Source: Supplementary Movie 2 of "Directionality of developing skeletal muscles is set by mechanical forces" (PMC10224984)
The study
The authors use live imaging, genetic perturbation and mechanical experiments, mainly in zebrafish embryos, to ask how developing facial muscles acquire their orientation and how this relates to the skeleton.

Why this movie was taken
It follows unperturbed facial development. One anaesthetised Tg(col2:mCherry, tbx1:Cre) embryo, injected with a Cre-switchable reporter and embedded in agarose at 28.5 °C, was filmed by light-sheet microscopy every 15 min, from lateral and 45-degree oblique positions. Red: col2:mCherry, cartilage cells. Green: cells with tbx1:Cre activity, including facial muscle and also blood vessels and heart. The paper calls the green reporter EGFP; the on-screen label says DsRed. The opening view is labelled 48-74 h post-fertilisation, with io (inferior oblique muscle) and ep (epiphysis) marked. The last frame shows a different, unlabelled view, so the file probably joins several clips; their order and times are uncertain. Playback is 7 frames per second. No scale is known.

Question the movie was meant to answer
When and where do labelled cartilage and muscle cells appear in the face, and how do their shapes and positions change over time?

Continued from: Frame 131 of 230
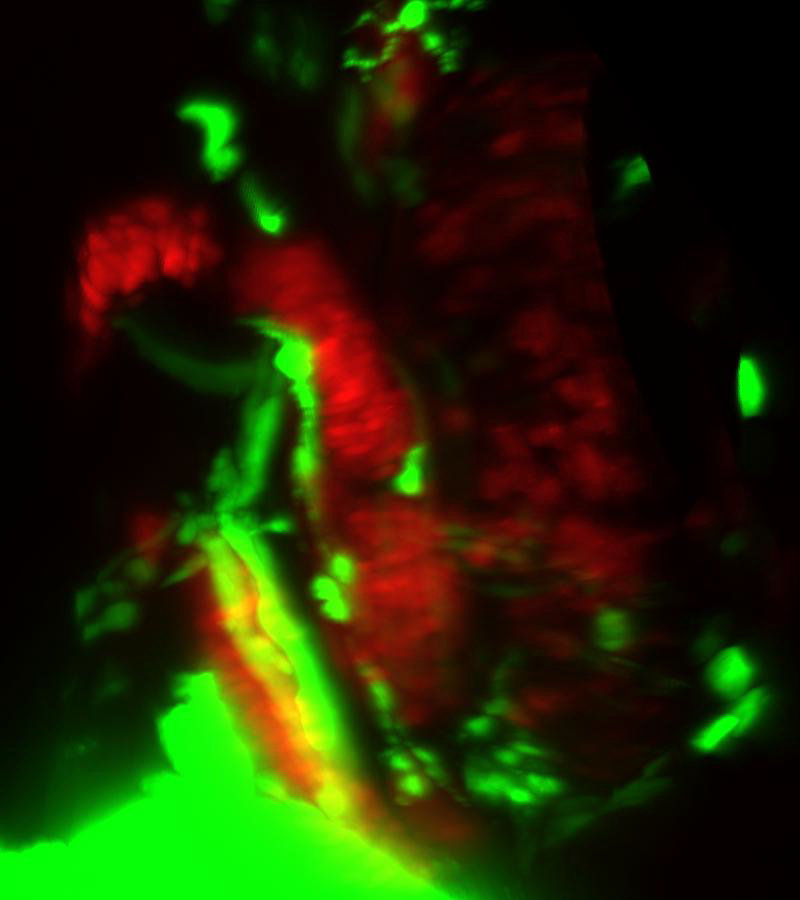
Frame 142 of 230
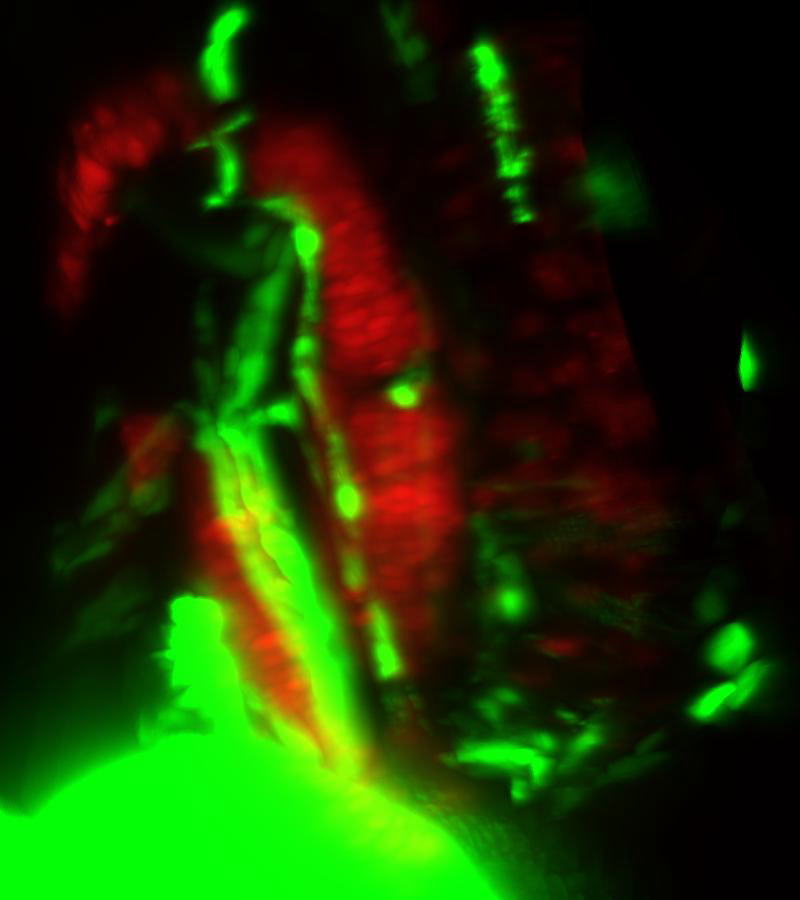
The jaw is still swinging forward while its cells finish ordering in place. Meckel's rod advances as nearly one piece, gaining only a few percent within itself. It outruns the cell at its presumed joint with the palatoquadrate and the ceratohyal's front end by about a third, so the distance from its tip to the joint grows by nearly a tenth. Those landmarks in turn move roughly one and a half to two times as far as the eye, and the heart-side mass follows. Head straightening or drift therefore probably explains much of the motion, with jaw extension added.

Palatoquadrate chondrocytes now form clear crosswise layers, as do those of the ceratohyal, and a sharper col2-poor gap separates Meckel's from the palatoquadrate. Cells there are probably being kept out of the cartilage programme to form the joint. A tbx1-lineage cell stays in this gap, its identity unknown.

The imp keeps its angle but lengthens by about a tenth, close to the growth of the neighbouring tip-to-joint span. Muscle and jaw thus extend together, which fits stretch between attachments or matched growth. Finer strands become visible along its midline-facing flank, perhaps added or newly exposed fibres. Bright, beaded cells appear there briefly and then vanish, consistent with migratory cells passing by without disrupting the muscle.

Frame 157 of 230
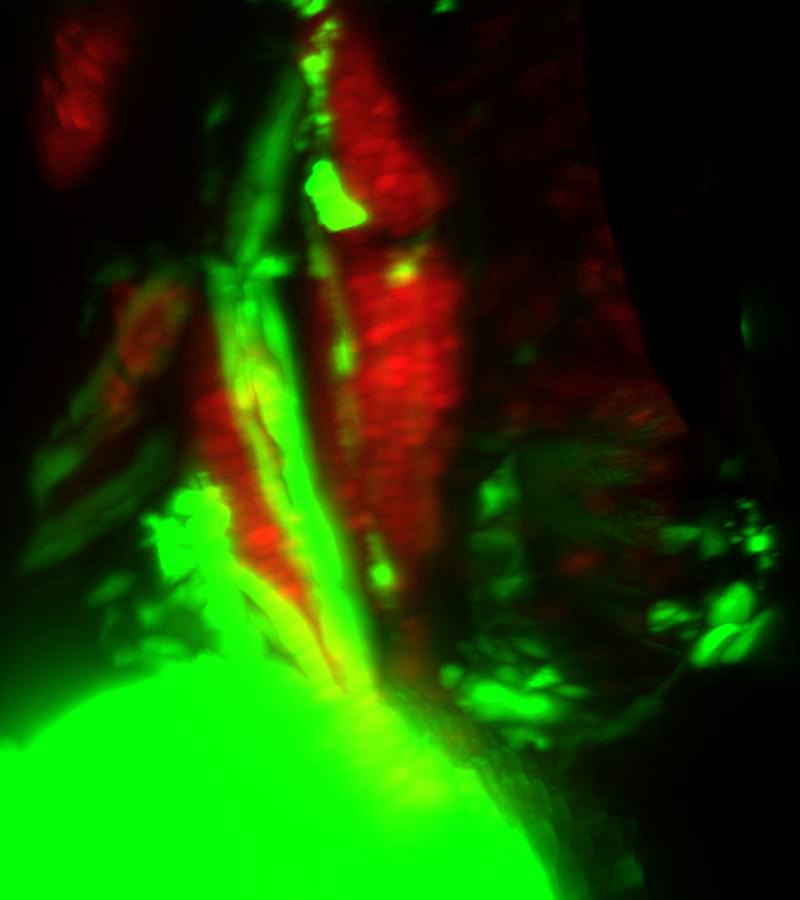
The lower jaw keeps moving forward as a unit, and its muscle chain is settling into line. The jaw joint and the imp's back end travel steadily by similar amounts, roughly one and a half times as far as the cells around the eye, which still fits head straightening plus jaw growth. The imp nearly keeps its length but turns a few degrees toward the head's long axis.

At its back end the imp meets the muscle along the ceratohyal, probably the interhyoideus, almost end to end. This refines my earlier view that the imp simply spans Meckel's and the ceratohyal; in larval zebrafish these two muscles join as the protractor hyoideus (PMC2270811). The second muscle's visible length increases, partly because it advances farther than the bright heart-side mass that had covered it. Opposite strands flanking a col2 rod also sharpen, suggesting paired hyoid muscles.

The tbx1-lineage cell stays in the joint gap and flattens across it. The vessel-like strand thins and a gap opens toward its rear, perhaps regression or loss from the imaged depth. Late in the interval bright beaded and rounded cells arrive at its front, along Meckel's inner edge, and change from frame to frame, consistent with crawling.

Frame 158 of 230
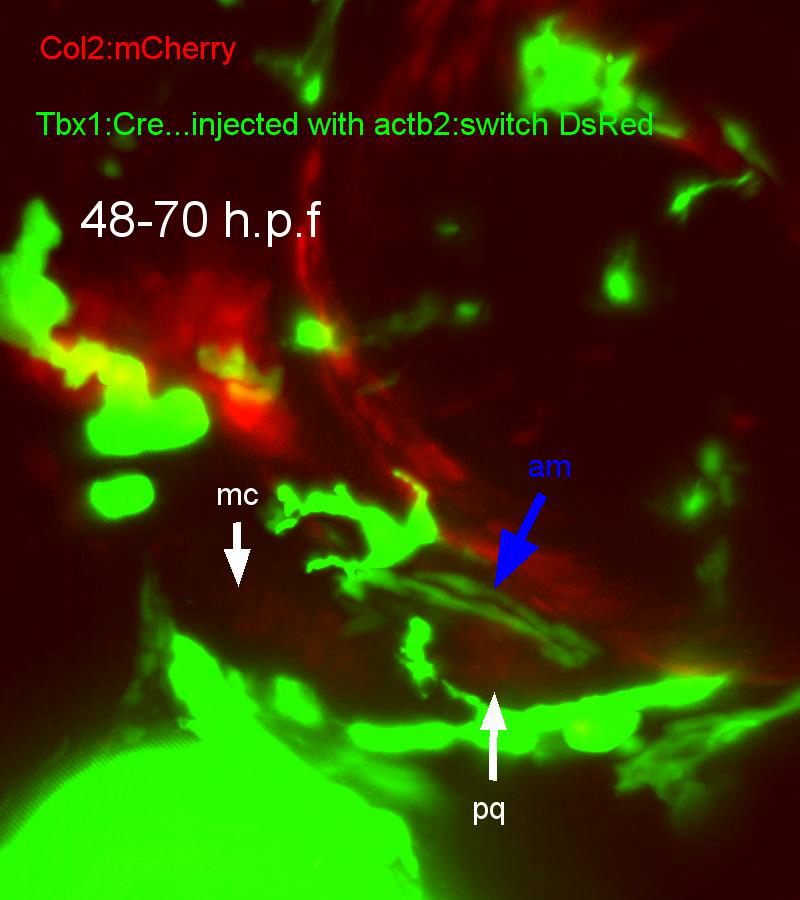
The movie restarts at 48 h in a side view of the jaw, so the ordered rods and hyoid muscles have not regressed; this shows the same early stage from another angle.

Here the jaw-closing muscle precedes recognisable cartilage. The "am", probably the adductor mandibulae, is already a slender group of long, roughly parallel tbx1-lineage strands running below the eye toward the jaw joint region. Col2 signal is only a dim haze at the palatoquadrate ("pq") and Meckel's ("mc") sites, without resolvable chondrocytes, while it is stronger near the nose and along the eye margin. These muscle cells have therefore elongated along a shared axis before strong col2 expression nearby, unlike the still disorganised imp at its 48 h start. Cartilage precursors without reporter could still be guiding them.

A large branched cell overlies the muscle's front end, possibly hiding its attachment; it may be migratory or a pigment cell. The thick strand below the palatoquadrate is probably vascular.

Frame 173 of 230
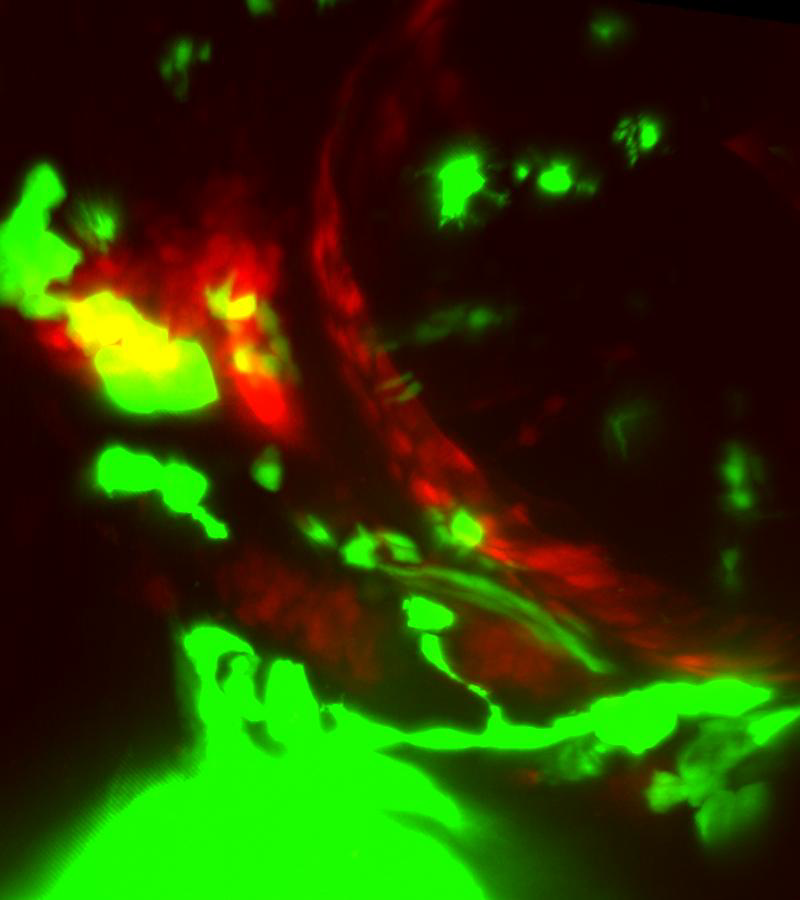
The jaw cartilages are now switching on col2 beside a muscle that already has its axis. After a static hold, the haze at the Meckel's and palatoquadrate sites becomes two masses of rounded, unstacked cells with a col2-poor gap between them, probably the future joint. Reporter also strengthens at the nose and eye margin, so part of this is general accumulation, but the separation is new.

The adductor mandibulae keeps nearly its length while its loose strands draw into a slimmer, slightly bowed bundle. Its forked back end becomes a point above the palatoquadrate, probably through fibre alignment as an attachment is refined. It tilts a few degrees, though the nasal tissue also shifts, so head rotation may contribute.

The large branched cell leaves the muscle's front end and smaller, changing cells replace it, favouring migratory cells over pigment. A cell near the joint gap stays, its thin process now continuous with the presumed vessel below; it may be a vascular sprout, perhaps the gap cell seen in the previous clip.

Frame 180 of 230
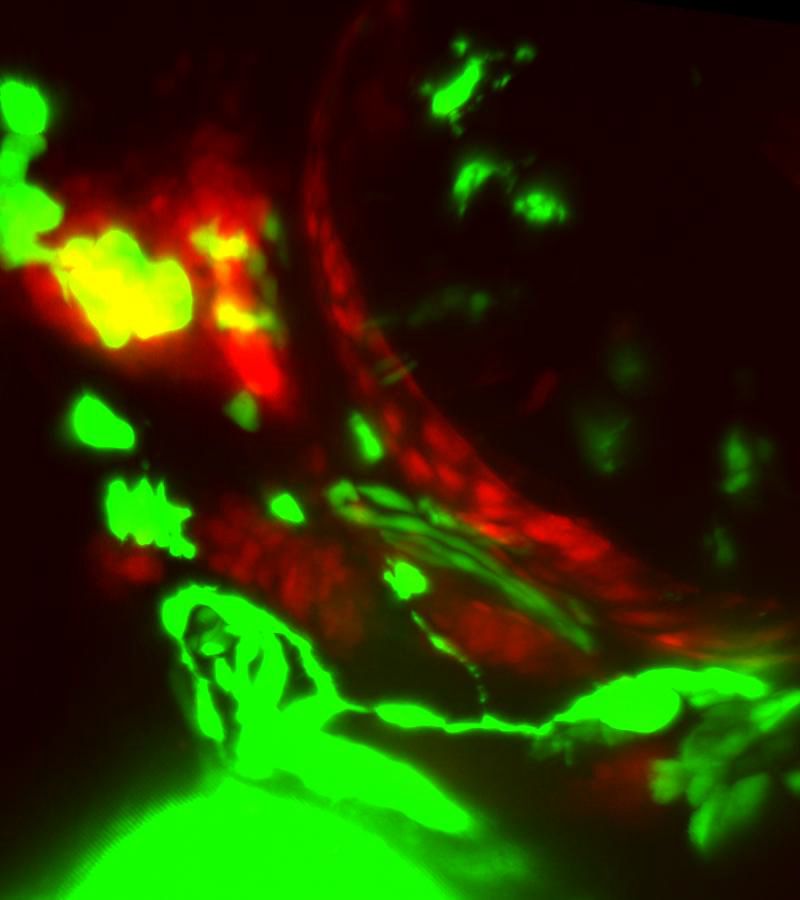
The adductor mandibulae is organising its front end toward the jaw joint while the cartilages beneath it are still assembling. The looped cells at its front gradually straighten and run into the main strands, which spread into several clearer parallel fibres. Some of those cells were therefore probably myocytes or fibre ends, rather than migratory cells as I suggested. The visible muscle barely lengthens if they are counted as part of it, and it tilts only a few degrees as jaw and nose shift forward.

Meckel's chondrocytes become individually resolvable but remain plump and unstacked, and a separate col2 patch strengthens beyond its tip, perhaps the opposite rod. Muscle alignment thus still precedes cartilage stacking here.

At the heart margin, the labelled mass below Meckel's opens into a bright loop enclosing spindle-shaped cells. It matches the imp cluster inside its vessel-like frame in the previous clip, so the inner cells are probably lower-jaw muscle and the loop vascular. A short process from the presumed vessel lengthens and appears to meet the loop, probably anastomosis, although projection could mimic contact. The joint-gap cell's process thins into beads and parts from the cell body while staying joined to the presumed vessel, so it is probably fragmenting or being pruned rather than drawn back into the cell.

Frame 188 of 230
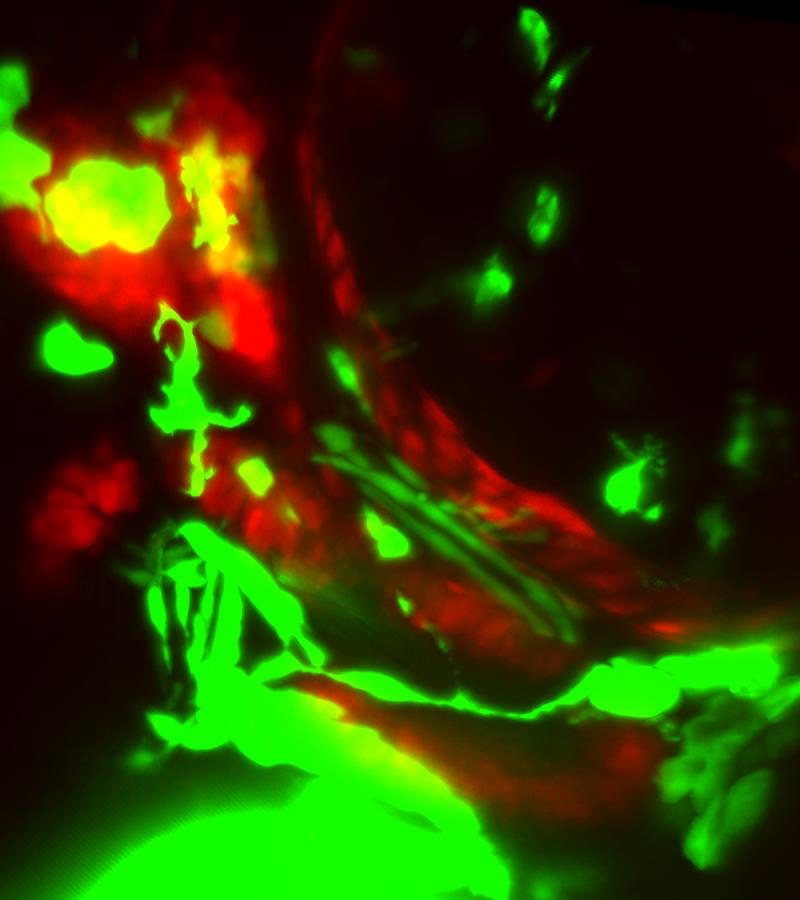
The adductor mandibulae is straightening and beginning to lengthen as the jaw in front of it moves nasally. Its curved, crowded strands gradually become a few straight, parallel fibres, and the front end advances with Meckel's while the back end barely shifts. The muscle therefore gains about a tenth in length and tilts several degrees. Forward displacement of the jaw end could be stretching it, but fibre growth or head rotation remain possible.

Meckel's cells stay plump and unstacked, while the patch beyond its tip becomes a cluster of rounded col2-positive cells. A new col2 band, probably the ceratohyal, emerges below the presumed vessel, partly uncovered by the heart-side mass.

The spindle cells inside the heart-side loop separate into long, tapered strands running toward Meckel's tip, strengthening their reading as lower-jaw muscle. A branched cell merges with the loop's outline, disappears, and a similar one later appears beyond it, consistent with crawling. The joint-gap cell's former process persists only as fading beads detached from the cell, and the upper bead becomes isolated, supporting fragmentation.

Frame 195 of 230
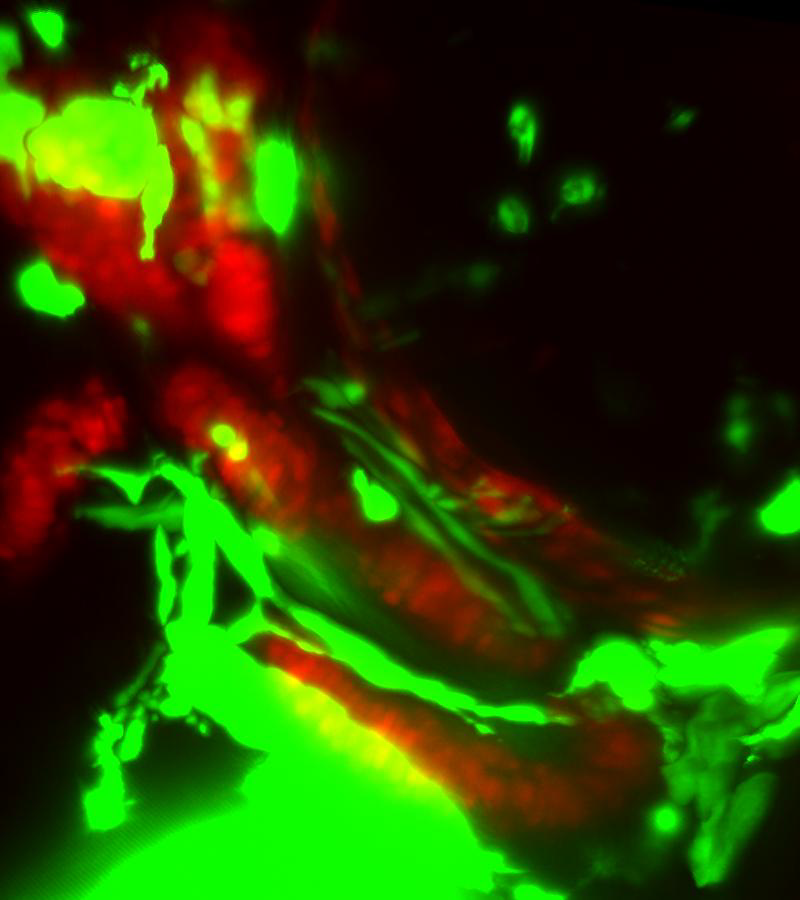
The jaw-closing muscle is lengthening as the jaw moves nasally, and the cartilages below it are starting to stack. The adductor mandibulae's front end advances with Meckel's while its back end barely moves, adding roughly another twentieth in length and several degrees of tilt. That fits stretch from the jaw end, though fibre growth or head rotation could contribute. Between its back half and the eye, a fan of short labelled strands is becoming distinct, perhaps another muscle. Palatoquadrate and ceratohyal chondrocytes now show crosswise layers; Meckel's cells remain plump, so stacking is not synchronous.

Near Meckel's tip, two tbx1-lineage processes extend toward the opposite col2 cluster, and the upper one reaches its edge late in the interval. The lower, spindle-shaped one could be a transverse jaw muscle fibre; the upper, branched one could be vascular. The presumed vessel loses its thin rear link and its remaining part thickens, suggesting disconnection and remodelling.

The joint-gap cell stays, while the last piece of its former process shrinks to a stub on the presumed vessel and disappears, completing the loss of this link. A labelled cell over Meckel's becomes two-lobed, possibly dividing. The branched cell crawls away toward the nose.

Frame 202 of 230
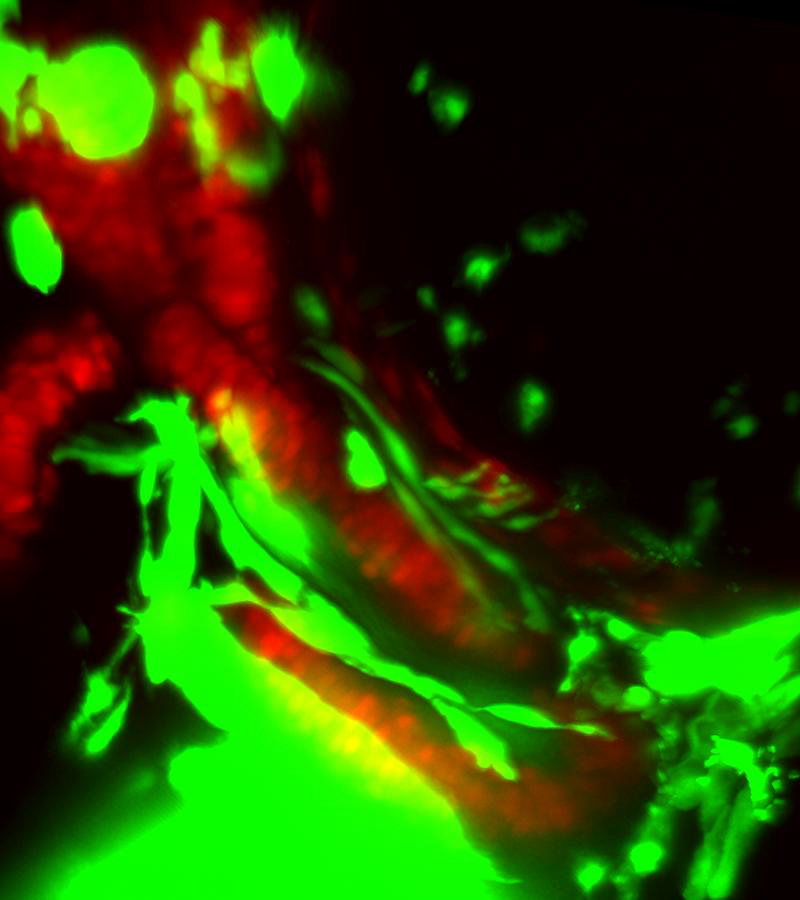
The jaw is still advancing and drawing out its closing muscle. The adductor mandibulae's front end moves nasally with Meckel's while its back end hardly shifts, adding a little under a tenth in length and several degrees of tilt. Palatoquadrate layers sharpen and the opposite col2 cluster begins to show flattened cells, whereas most cells of the near Meckel's remain plump.

Near Meckel's tip, the upper tbx1-lineage process thins, loses contact with the opposite cluster and withdraws to a blunt hook, while the lower spindle persists. This fits an exploratory vascular sprout or crawling cell above and a jaw muscle fibre below.

The two-lobed cell over Meckel's stretches into a strip along the rod, so elongation now looks likelier than my suggested division. A labelled band brightens behind it, perhaps muscle coming into view. The presumed vessel gains a thick branch over the ceratohyal and a thin rearward extension, so it is still remodelling rather than simply regressing.

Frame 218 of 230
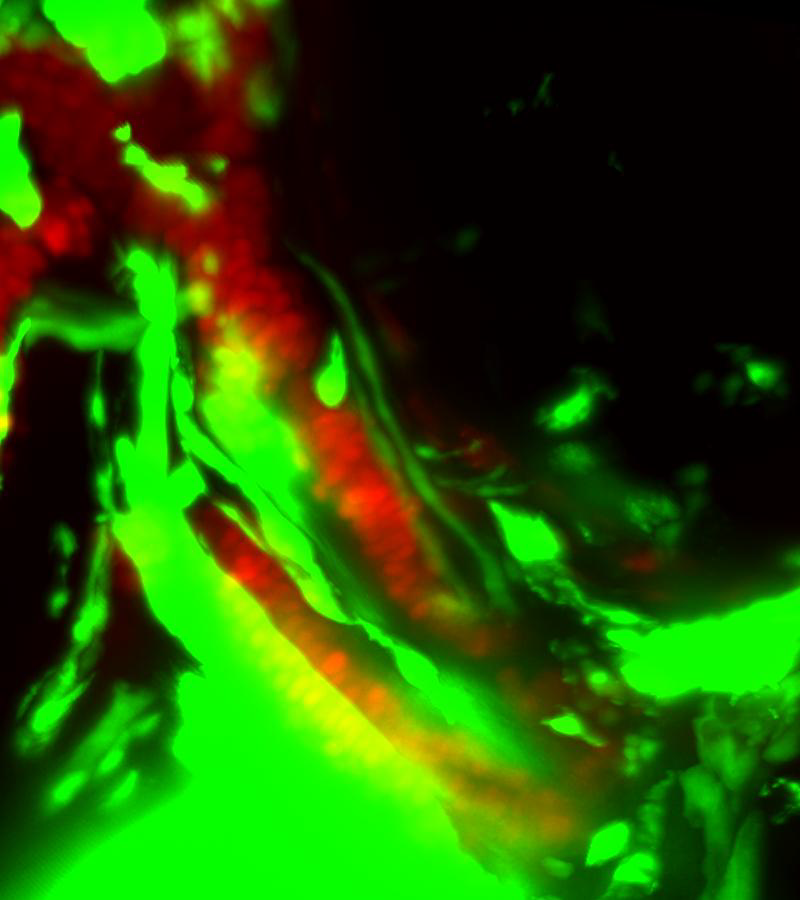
The lower jaw keeps advancing, and the adductor mandibulae keeps lengthening with it. Its front end travels nasally with the jaw while its back end moves far less, so over this longer interval the muscle gains between 15 and 20% in length and turns about ten degrees toward the jaw's direction of travel. Its strands stay continuous and parallel, which fits fibres elongating under pull from the jaw. Nasal tissue also shifts, though less, so head straightening still contributes.

Palatoquadrate layers sharpen, and Meckel's cells now begin to flatten crosswise. At its joint end Meckel's also gains a small knob of rounded col2-positive cells projecting past the gap, probably the start of the retroarticular process. The lower process at Meckel's tip persists and widens into a band toward the opposite side, strengthening its reading as a transverse jaw muscle, probably the intermandibularis anterior. The thick strand behind it also lengthens; it may be the imp rather than a vessel.

The strip over Meckel's breaks into rounded bodies, so it was probably more than one cell, or one that fragmented. The joint-gap cell stays and points a short tip nasally. A bright cell passes quickly along the midline side and is gone, consistent with migration.

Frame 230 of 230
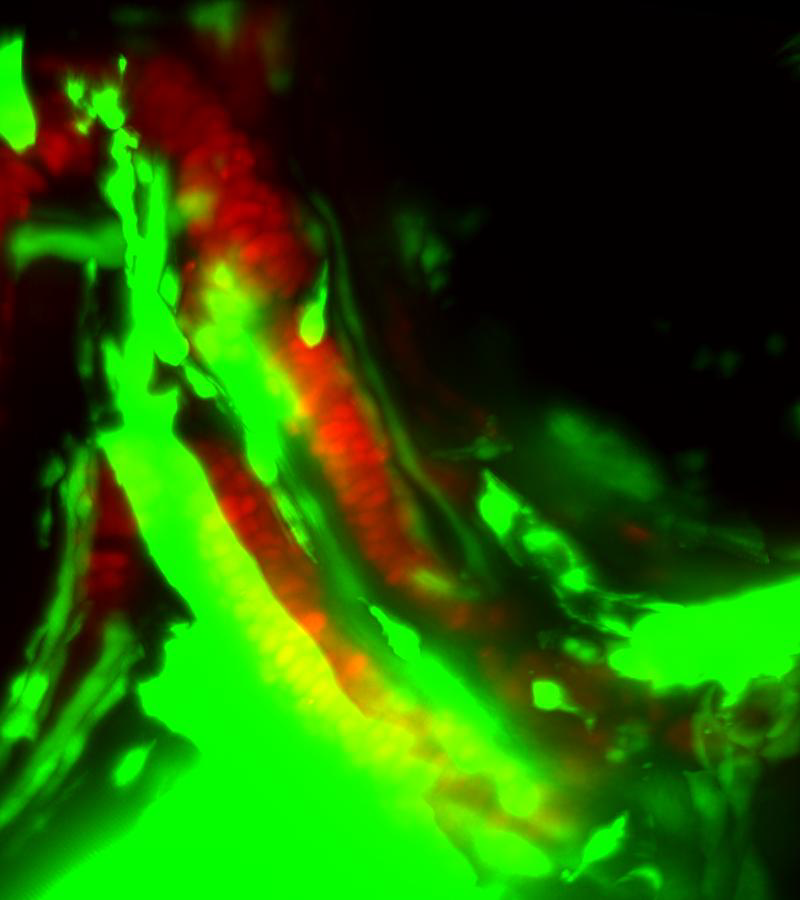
The jaw keeps swinging forward, but its closing muscle now mostly turns and gains only a few percent in length. The adductor mandibulae tilts several degrees as its strands stay parallel. Displacement falls off from Meckel's tip through the joint to the back of the muscle, which fits head straightening plus jaw extension; pull from the jaw is still possible.

Meckel's chondrocytes flatten further into crosswise stacks. The transverse muscle at its tip becomes a compact, even-edged band meeting the thick strand, which travels with the jaw and keeps a frayed front end. This strengthens its reading as the imp. Across the midline, scattered spindles become two long, parallel strands beside emerging col2-positive layers, probably the opposite hyoid muscles and ceratohyal, partly uncovered by the heart-side mass.

The presumed vessel over the ceratohyal frays and breaks, suggesting regression there. Branched cells repeatedly change shape around Meckel's tip, and at the end a beaded cell lies along the imp's front, consistent with crawling. The joint-gap cell remains, tapering forward.

